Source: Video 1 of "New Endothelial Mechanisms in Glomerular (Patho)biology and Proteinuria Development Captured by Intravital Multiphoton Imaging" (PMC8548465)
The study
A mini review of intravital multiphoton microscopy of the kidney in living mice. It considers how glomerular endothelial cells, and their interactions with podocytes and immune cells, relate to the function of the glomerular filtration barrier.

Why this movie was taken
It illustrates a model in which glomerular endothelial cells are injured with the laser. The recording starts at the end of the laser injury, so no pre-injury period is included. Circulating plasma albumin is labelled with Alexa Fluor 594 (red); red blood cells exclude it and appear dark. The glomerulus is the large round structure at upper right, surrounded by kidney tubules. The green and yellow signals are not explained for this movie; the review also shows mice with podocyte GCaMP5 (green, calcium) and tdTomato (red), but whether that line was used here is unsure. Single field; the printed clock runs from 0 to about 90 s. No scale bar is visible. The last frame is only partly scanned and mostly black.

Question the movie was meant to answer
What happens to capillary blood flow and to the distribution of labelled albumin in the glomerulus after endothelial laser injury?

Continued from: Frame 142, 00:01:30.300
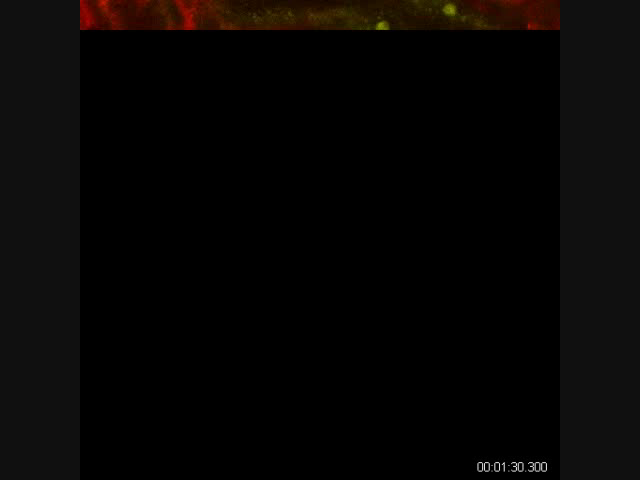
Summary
The glomerular tuft filters plasma through endothelium, basement membrane and podocytes into Bowman's space, normally holding back cells and nearly all albumin. At 0 s, just after laser injury, labelled albumin fills the capillary loops and Bowman's space is as dark as the tubule lumens. Within about 4 s the loops gain roughly a quarter more albumin signal, and plasma and red cells redistribute among them. The outer-loop pattern then holds from about 5 s and the inner one from about 20 s. This probably means cell-poor, perhaps slower perfusion without complete arrest. Peritubular capillaries keep exchanging plasma and red cells throughout.

Bowman's space starts to brighten at about 10 s. Its signal doubles by about 27 s, rises at a nearly steady pace to about 60 s, then more slowly. By the last complete scan at 90.3 s it has more than three quarters of the signal of the brightest loops, about five times its starting level. Albumin has very probably crossed the injured barrier. Nearby tubule lumens remain dark. The final partial scan adds nothing about the glomerulus.

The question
The movie answers the question partly. Its stronger result is albumin redistribution. Bowman's space fills evenly and progressively from about 10 s while tubule lumens stay dark and the tissue moves only slightly, so neither a general rise in brightness nor a depth change explains it well. The wide crescent brightens nearly everywhere at once, with no front from the injury, so the leak site cannot be placed. In another laser-injury study, mouse glomeruli leaked a circulating tracer straight after irradiation, the injured spot was autofluorescent, and perfusion was not lost (PMC9550881). The glow, leak and continued perfusion here fit that picture.

Blood flow is answered less clearly. Changing inner-loop patterns argue against complete arrest, and their growing persistence suggests slowing, but scans over a second apart cannot measure speed. Much of the alternation between rounded and elongated pockets in the outer loops follows movement of the surrounding tissue, probably breathing, and should not be read as flow. Without pre-injury frames or an uninjured control, the changes are tied to injury only by their timing.

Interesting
First, dark rounded bodies on the outer surface of the loops become outlined as Bowman's space fills (compare 7.7, 45.2 and 90.3 s), at places where green-channel signal was seen earlier. Some are probably podocytes, so part of what I called plasma channels could be urinary space, which would weaken the evidence for slow flow. Confidence is moderate. Labelled podocytes plus a separate red-cell label would test this.

Second, loops next to the glow lose albumin signal from about 34 to 60 s while other loops keep theirs, and a dark rounded profile much larger than a red cell forms there and stays. A local clot, gathered cells, or a structure moving into view could explain it. The change is fairly sure, the cause unknown. Z-stacks with platelet and leukocyte labels would help.

Third, albumin fills Bowman's space while nearby tubule lumens stay dark. Filtrate flow may be slow, or these tubules may belong to other nephrons. Imaging the urinary pole with a freely filtered dye would distinguish them.

Fourth, albumin signal along the inner borders of tubules on several sides of the field dims, often fastest in the first 15 s. Because refreshed plasma does not dim in the same way, bleaching of dye held in place is a likely cause, with onward endocytic transport or depth change possible. Uninjured controls scanned identically would test this.

